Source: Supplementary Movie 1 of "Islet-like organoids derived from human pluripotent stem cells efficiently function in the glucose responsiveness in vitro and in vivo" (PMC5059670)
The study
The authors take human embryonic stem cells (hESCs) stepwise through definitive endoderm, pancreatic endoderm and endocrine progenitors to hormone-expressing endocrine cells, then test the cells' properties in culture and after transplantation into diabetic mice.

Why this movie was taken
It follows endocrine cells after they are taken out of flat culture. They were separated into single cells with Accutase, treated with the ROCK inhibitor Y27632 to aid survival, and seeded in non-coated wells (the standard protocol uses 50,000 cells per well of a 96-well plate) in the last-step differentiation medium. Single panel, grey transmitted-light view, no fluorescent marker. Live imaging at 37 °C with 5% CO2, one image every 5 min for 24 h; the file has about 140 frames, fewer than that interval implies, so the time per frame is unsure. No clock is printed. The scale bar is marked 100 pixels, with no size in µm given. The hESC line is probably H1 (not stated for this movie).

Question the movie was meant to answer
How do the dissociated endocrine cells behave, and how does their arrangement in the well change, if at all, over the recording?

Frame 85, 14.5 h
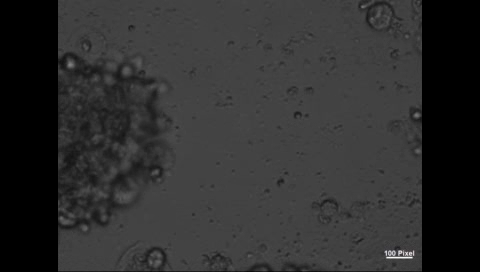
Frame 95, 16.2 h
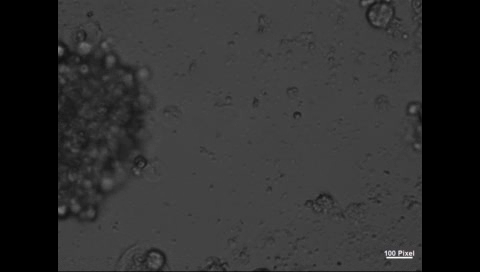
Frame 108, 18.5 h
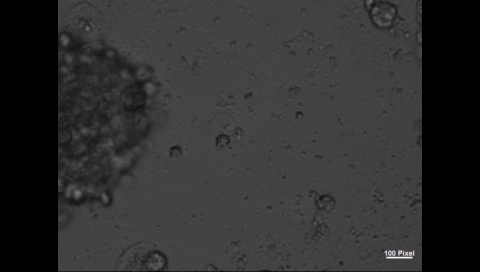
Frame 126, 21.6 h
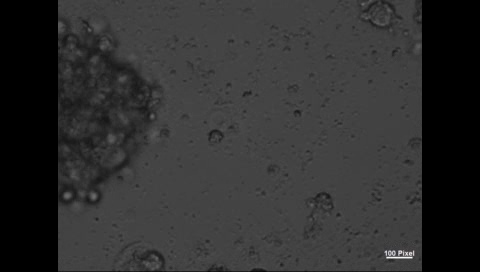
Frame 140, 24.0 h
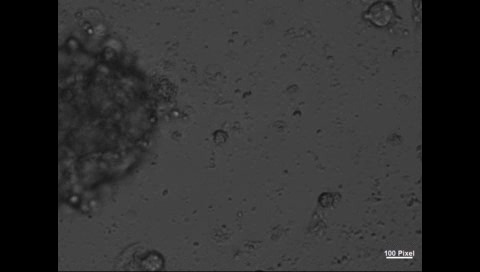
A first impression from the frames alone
One large granular cell may travel from within the tissue to its edge before it ruptures. Seen: a large outlined granular body lies inside the tissue at 15.0-15.7 h. Similar but blurred round bodies lie nearer the margin at 17.1-18.5 h. A body of similar size bulges sharply at the margin at 20.5-21.2 h and loses its rim by 21.4-21.6 h. The notes treat the first and last as separate. Inference: they may be one cell sorted outward before death, or a cell-in-cell body being expelled. The 16.2 h jump breaks the track, and rolling could carry it to the edge.

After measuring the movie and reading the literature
A granular cell reaches a cluster's edge
In one movie, one large grainy cell-sized body can be followed from behind the outline of a forming islet-like cluster to its rim, where its own outline breaks up; the cluster was turning at the time, and a single focal plane cannot show whether the body was carried there or moved out by itself.

The decisive test, following the cell and its same-depth neighbours in 3D, cannot be run on this single-plane file, so whether the cell was carried or moved out by itself stays open. This is one body in one movie.

The first reader suspected that the granular body behind the tissue outline at 15 h and the one bulging from the rim at 21 h were one cell. The pixels favour that. A blind ring scan puts one body of constant size first in 19 of 22 sampled frames between 85 and 124 and second in the other three. The weak stretch is frames 95-104, where ring scores fall within the range of chance, and the jump at 94-95, where interior texture decorrelates. Identity there is inferred from position and size.

The tissue was itself moving. It drifted up and to the right, faster below than above, on a still stage. The body's upward motion is largely that of its neighbours. Its outward motion is not: in frames 86-94 none of 42 neighbours, and in frames 95-108 none of 18, moved as far right, and residuals of its size were found in 2 of 120 and 9 of 74 control tracks. In frames 109-124 no private motion was detected, with only three neighbours to compare. At the jump the margin retracted and cut the distance to the edge from 50 to 28 px, but the edge stood at nearly the same place in frames 86 and 124, so the net approach is the body's own.

I still prefer rolling, at about 60%. The body is as sharp as debris on the well floor and appears abruptly in focus, from which I infer that it lies on the underside; a turning aggregate can move its underside differently from blurred texture higher up. That is an inference without a positive test: local sharpness did not predict displacement. Sorting of a failing cell keeps about 20%. An origin inside the tissue is not shown.

The end looks like breakdown: an intact rim at frame 124, broken by 125-127, and a granular mass at the margin to the end. No death marker was used, and simple texture and darkness measures show no sharp step, so turning out of focus remains possible. Cell-in-cell expulsion has no visible support.

The paper's passages and figures read show only end-point clusters. Rotation during assembly and cell loss during endocrine aggregation are known. The other movie cannot test it. Interest is low.

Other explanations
1. Outward sorting or expulsion of a failing cell relative to neighbours: about 20%. For: residuals equalled by only 2 of 120 and 9 of 74 controls. Against: no private motion detected in f109-124 (weak, 3 neighbours); starting depth unknown; control tracks may lie at other depths.
2. Two different bodies: about 15%. For: interior decorrelates at the jump; ring scores near chance in f95-104; body did not follow the rim's -13 px. Against: one ring only, same radius, small steps.
3. Cell-in-cell body expelled: <5%, untested. No host, vacuole or second nucleus seen; ROCK inhibitor was used, and entosis is reported to need Rho/ROCK (abstracts), though persistence of inhibitor is unknown.
4. Apparent rupture is the body turning out of focus: about 25%. For: aggregate moves; no sharp step in Laplacian or darkness. Against: granular remains sharp at the same rim site f131-140.
5. Stage drift excluded. A missing time interval at f94-95 is possible: 140 frames is fewer than the stated 5 min interval implies.

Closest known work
Nearest opened: PMC13248798, cell-microgel aggregates that rotate and translate while assembling, shown by tracks of their constituents. Same: constituents carried by a turning aggregate. Differs: microgels, substrate-adherent cells, no dying cell. Left as new here: only one unmarked example of a granular cell reaching the rim before breakdown in an hESC endocrine aggregate.
PMC13163220 (opened): hPSC endocrine progenitors self-aggregate with about 40-50% loss and exclude non-endocrine and proliferative cells. Differs: population level, no single-cell track in the passages read.
PMC5624876 (opened): entosis time-lapse, inner cell exits in 4 of 13. Differs: tumour monolayers.
PMC7788919, PMC3925315 (abstracts only): sorting by E-cadherin in ES-cell aggregates; in the latter, less adhesive cells envelop wild type. Differs: genetic mosaics, no death.

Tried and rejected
My first draft said that the trip was mostly shared motion and edge retraction. The local-neighbour test and the f86/f124 edge positions went against that for the outward direction, so the claim was withdrawn. Backward template tracking failed. The mask edge was noisy. A second ring as same-plane control scattered too much. Sharpness against displacement gave no support for depth (r=0.19). Laplacian and darkness did not mark the rupture. Searches for shedding of dying cells from aggregates found no closer match.

